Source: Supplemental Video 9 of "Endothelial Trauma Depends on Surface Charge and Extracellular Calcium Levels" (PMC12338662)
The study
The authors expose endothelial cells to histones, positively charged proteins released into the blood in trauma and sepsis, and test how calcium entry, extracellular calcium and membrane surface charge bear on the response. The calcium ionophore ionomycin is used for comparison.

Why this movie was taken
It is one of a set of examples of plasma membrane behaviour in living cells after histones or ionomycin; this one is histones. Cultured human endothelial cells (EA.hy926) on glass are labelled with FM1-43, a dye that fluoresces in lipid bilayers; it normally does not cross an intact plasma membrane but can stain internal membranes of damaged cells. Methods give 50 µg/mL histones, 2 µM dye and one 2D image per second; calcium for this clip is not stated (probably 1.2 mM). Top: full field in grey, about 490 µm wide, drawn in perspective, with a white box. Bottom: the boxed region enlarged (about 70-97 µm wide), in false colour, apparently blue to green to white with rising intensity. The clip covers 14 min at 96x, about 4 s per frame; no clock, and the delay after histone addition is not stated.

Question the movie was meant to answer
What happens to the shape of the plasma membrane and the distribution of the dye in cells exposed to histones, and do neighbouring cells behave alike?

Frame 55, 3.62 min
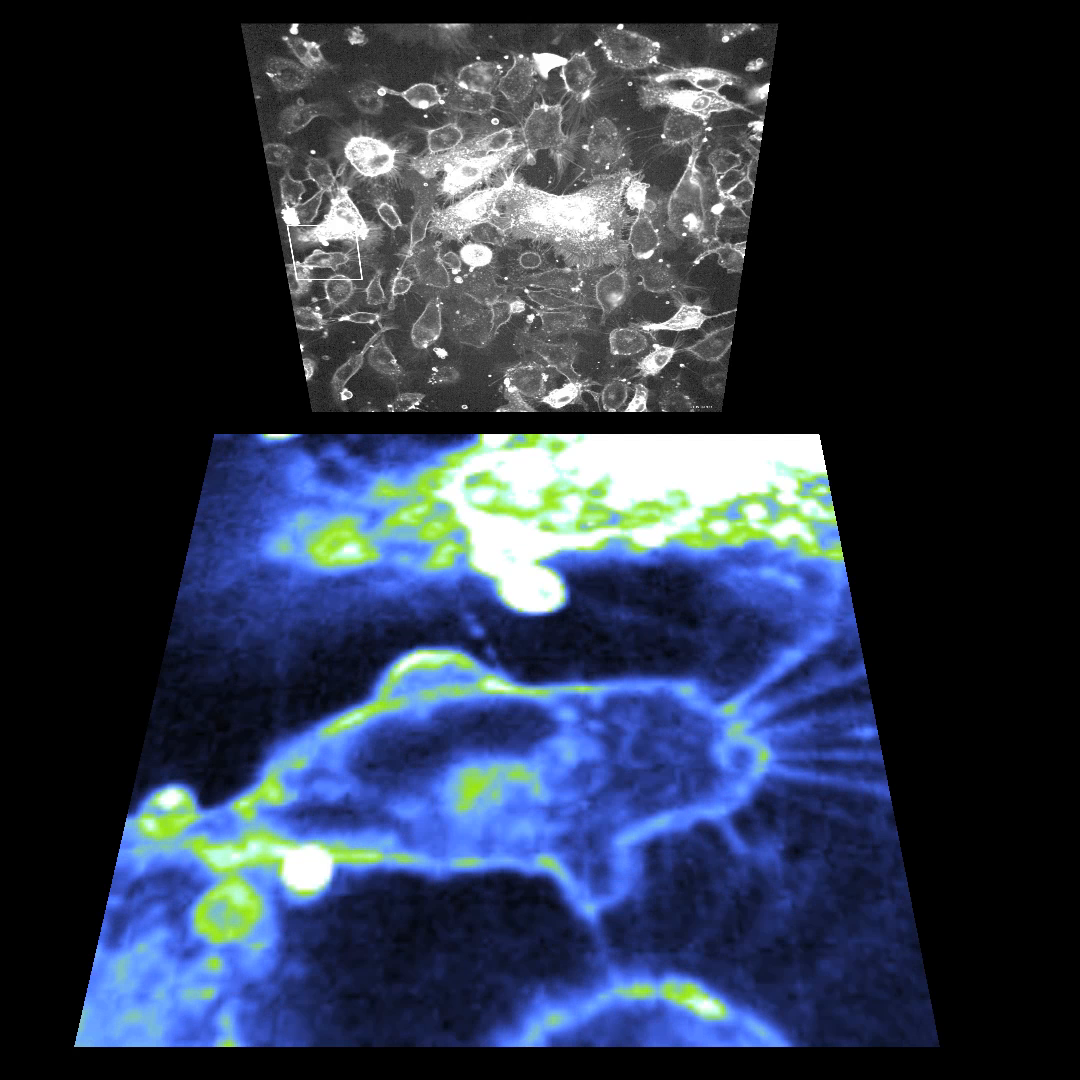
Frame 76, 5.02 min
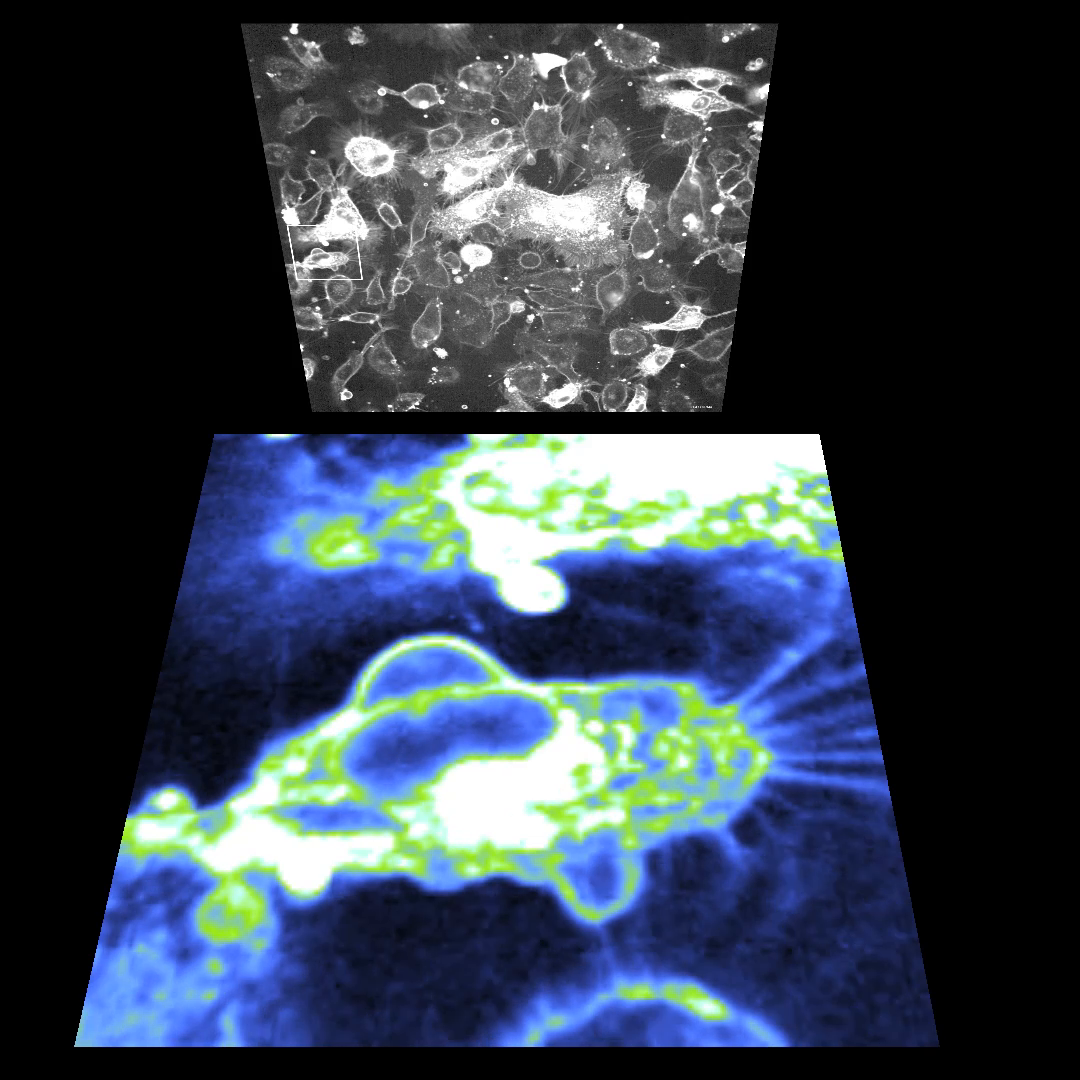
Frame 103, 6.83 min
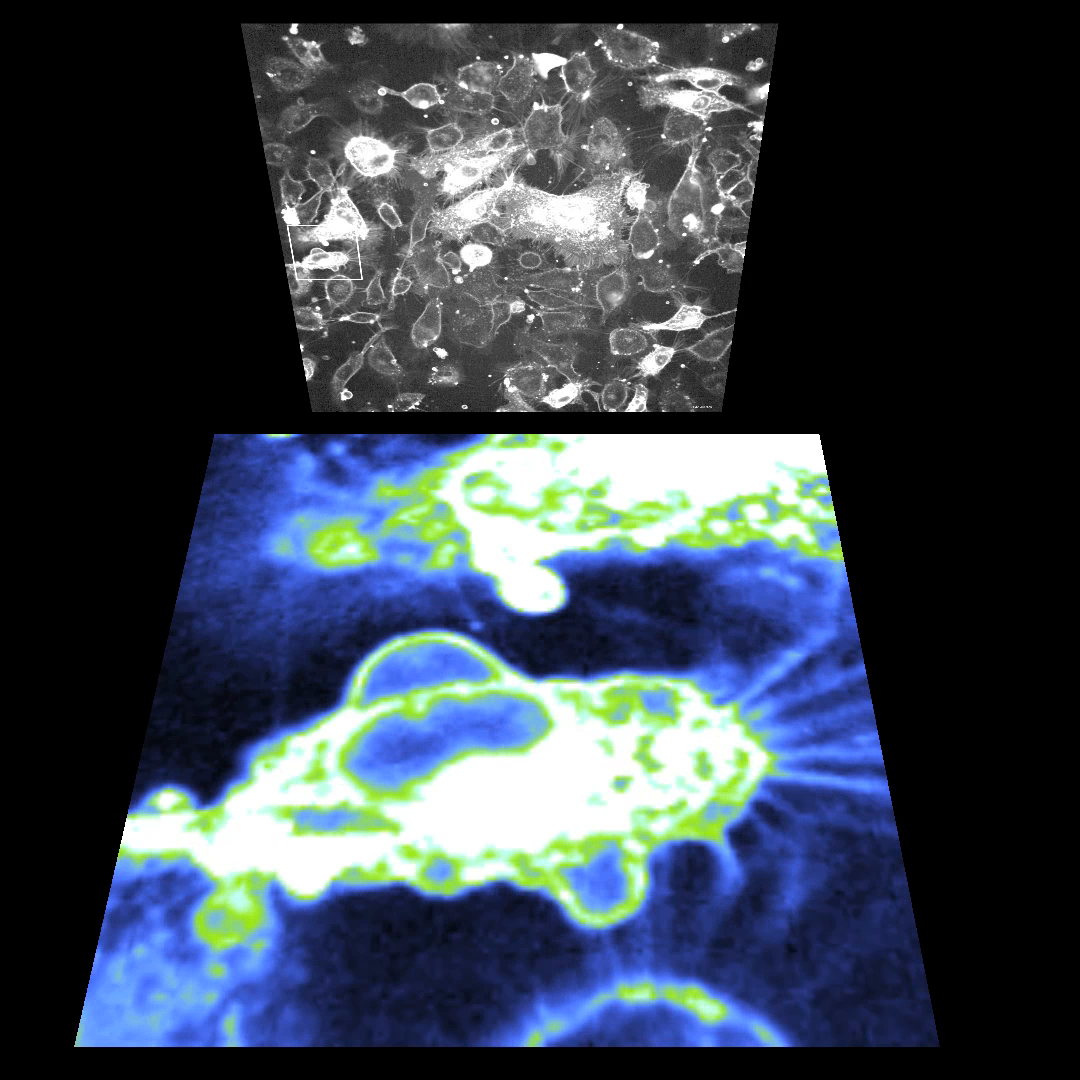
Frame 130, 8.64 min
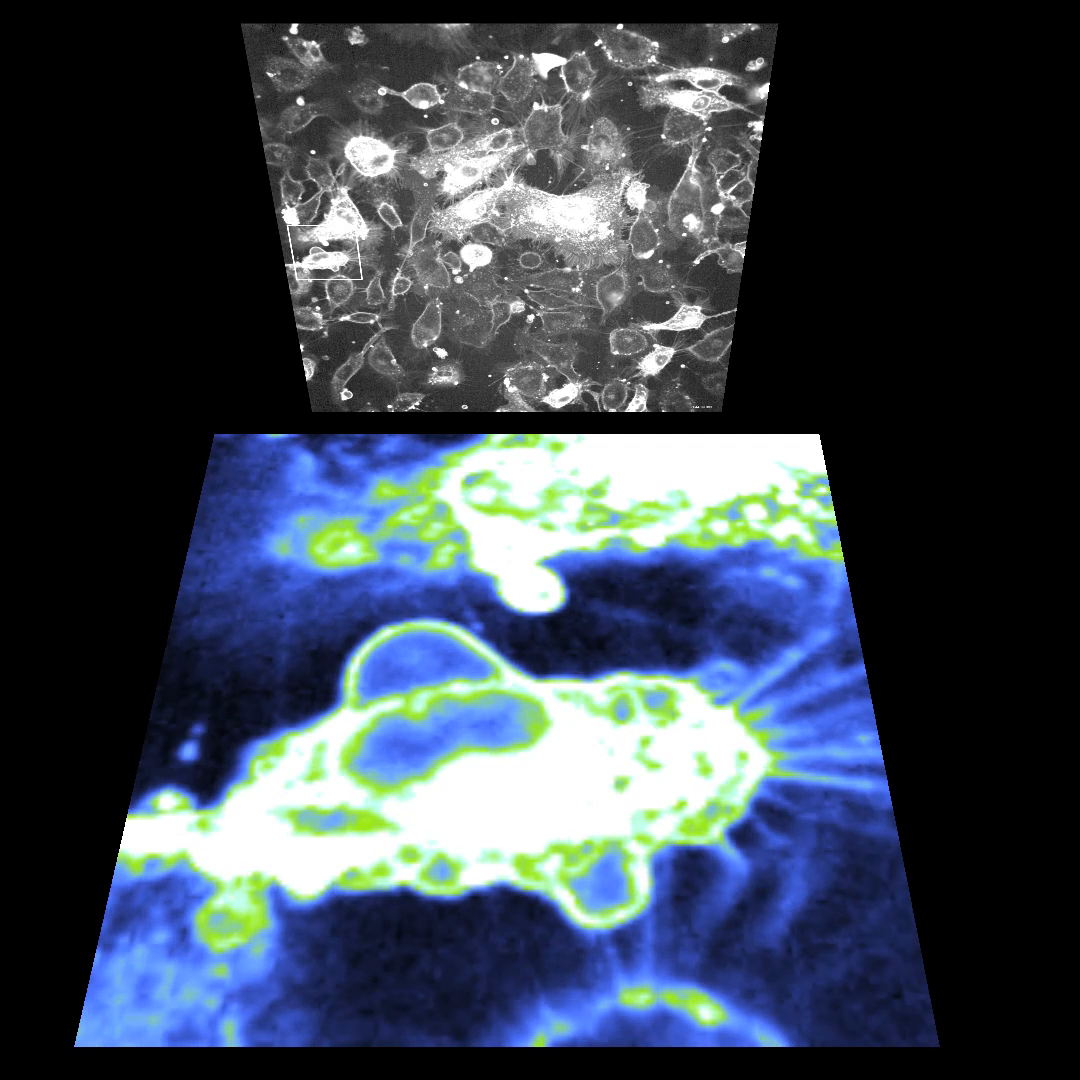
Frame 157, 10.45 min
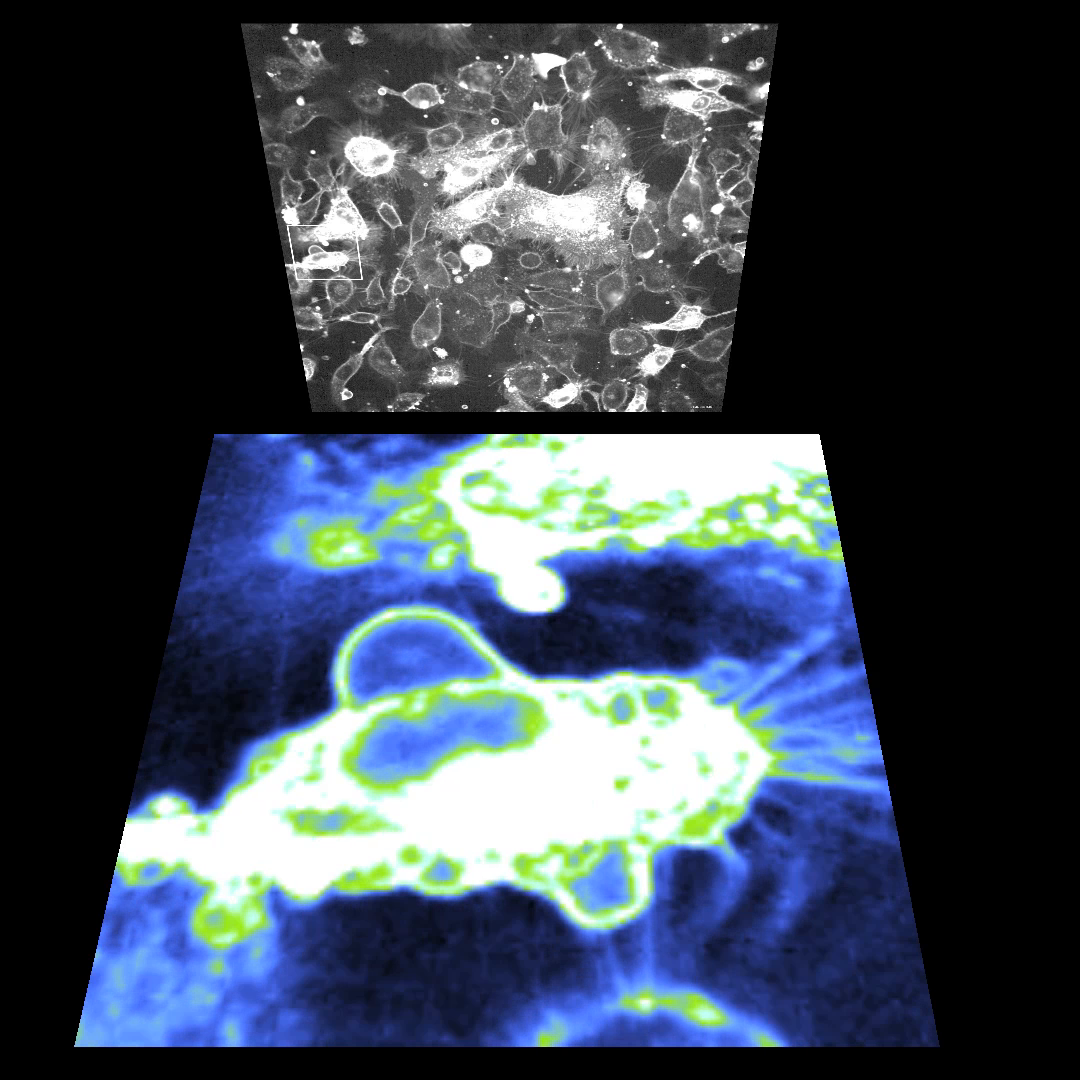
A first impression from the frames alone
A focal dye-bright spot appears before the cell-wide dye rise in two cells. Seen: in the first cell a compact FM1-43 spot, brighter than the adjacent outline, lights up in the fold at about 3.15 min, while the interior is only beginning to brighten. The interior brightens and the fold inflates within the next half minute. In the lower neighbour a bright body appears at the margin near 13.0 min, and slight general brightening follows from about 13.2 min. Known: a single membrane profile should stain about like the outline, so a brighter spot implies stacked or folded membrane, vesicles, or extra dye access; calcium entering a wound can recruit vesicles. Inference: the spot could be the entry site, a failed repair patch, or local scrambling that precedes the leak. A common sequence would mean that injury starts at a point rather than over the whole surface. In the second cell a vesicle that settled there remains possible.

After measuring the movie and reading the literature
Dye-bright spot precedes whole-cell dye filling
In 5 of 8 filling cells examined in this histone movie a small dye-bright spot appeared seconds before dye spread through the cell, a focal start that the source paper already describes as "hot spots".

Does histone injury start over the whole endothelial membrane or at a point? What cannot be said comes first: the cause of the spot is untested, because only FM1-43 was imaged, and spots do not predict filling. Of eleven strong new spots in the full field four were followed by a local rise, against 17% of random positions (p about 0.10).

The sequence itself is seen. In 5 of 8 filling cells examined in this movie a compact spot brightens before the wider cell. In the first cell a dim fold on the flank is visible for about 40 s; its brightness then doubles by frame 44 and saturates by 47, while the intact upper outline holds until about frame 52. The juxtanuclear region rises one frame after the spot, the left cytoplasm three, the right six and the far pole ten. The spot becomes the cap of the growing bleb. In the lower neighbour a marginal body brightens in place from frame 194; the cell centre rises from 197 and the inset interior from 201, while a reference cell is flat. Cells C, E and F show spot, near ring, then wider surround. In three cells no spot came first. One of two cells examined in another histone movie gives a partial repeat, with slow cytoplasmic brightening already under way.

Several measurements weaken a simple entry-point story. Onset is broadly later with distance, but the 5-20 um bins do not separate, and at a strict threshold the apparent origin moves to the juxtanuclear patch. A one-frame lead could reflect two signs of one event. The neighbour's inset interior had faded earlier, so its rise only regains the starting level. A full-field ROI beside the first spot gives the reverse order.

I favour local permeabilisation at about even odds. Vesicle-triggered uptake, bleb geometry and a repair patch remain open.

The source paper already reports the phenomenon: uptake begins in subcellular "hot spots" and spreads, sometimes after vesicle contact, and this cell is Figure 4 panel B3. It infers endocytic trafficking. Spread within tens of seconds sits more easily with direct entry, but that is inference from display-mapped data. What is left as new is small: the timing in five cells and the count of spots that led to nothing. Figures 2, 3 and 4 were viewed; Supplements 2 and 3 were not. Raw 1 s images with calcium, annexin and labelled histone would test the cause.

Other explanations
1. A vesicle lands and triggers local uptake that spreads by endocytic traffic (the paper's view), about 0.2. For: most new bright spots sit on places that do not fill, as settling bodies would; media-14's bodies could be vesicles. Against: both inset spots brighten in place with no visible approach; about 25-30 um in about 40 s seems quick for vesicle traffic (inference). Arrival from above the plane is not excluded.
2. Bleb or fold geometry: stacked membrane looks bright and dye enters elsewhere, about 0.15. For: a fold precedes the spot; F's spot becomes a ring; the juxtanuclear origin at the high threshold. Against: the fold stayed dim about 10 frames, then doubled within two.
3. Repair patch or recruited vesicles after an earlier calcium leak, about 0.1; fits the timing, untested.
4. Artefact or coincidence (focus, drift, saturation, chance particle), about 0.05 overall, higher for the neighbour (about 0.15). Background was flat at onset in the first cell and the reference cell was flat for the neighbour.

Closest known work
The only paper opened is the source, PMC12338662 (in passages): same observation in the same cells; it attributes it to endocytic trafficking or vesicle contact. Left as new relative to it: only the spot-to-cell timing, measured in 5 cells, and the count of spots without local filling.
From search abstracts, not opened, so leads only: PMC11732447 (histone globular domains and membrane leakage), PMC7461478 (histone H4 permeabilises neutrophils), PMC9527316 and PMC10161044 (local response at endothelial wounds), PMC4942495 (dye entry after laser wounding), PMC6294780 (subcellular events before rupture in pyroptosis). Checks.

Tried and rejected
Spots as a predictor of failure: not supported, 4 of 11 against 17% at random, p about 0.10. A universal precursor: rejected, absent in 3 of 8 cells in this movie and 1 of 2 in media-14. A single clean wave from the spot: only partly supported, threshold-dependent. A passive particle in the neighbour: not favoured, since the cell centre rises 3 frames later while a reference cell is flat, but not excluded. Frame duplication cannot create the sequence but blurs the first cell's spot onset by one frame. Direct entry against endocytic traffic: not separable here. Ionomycin as a negative control: not tested at enough frames.

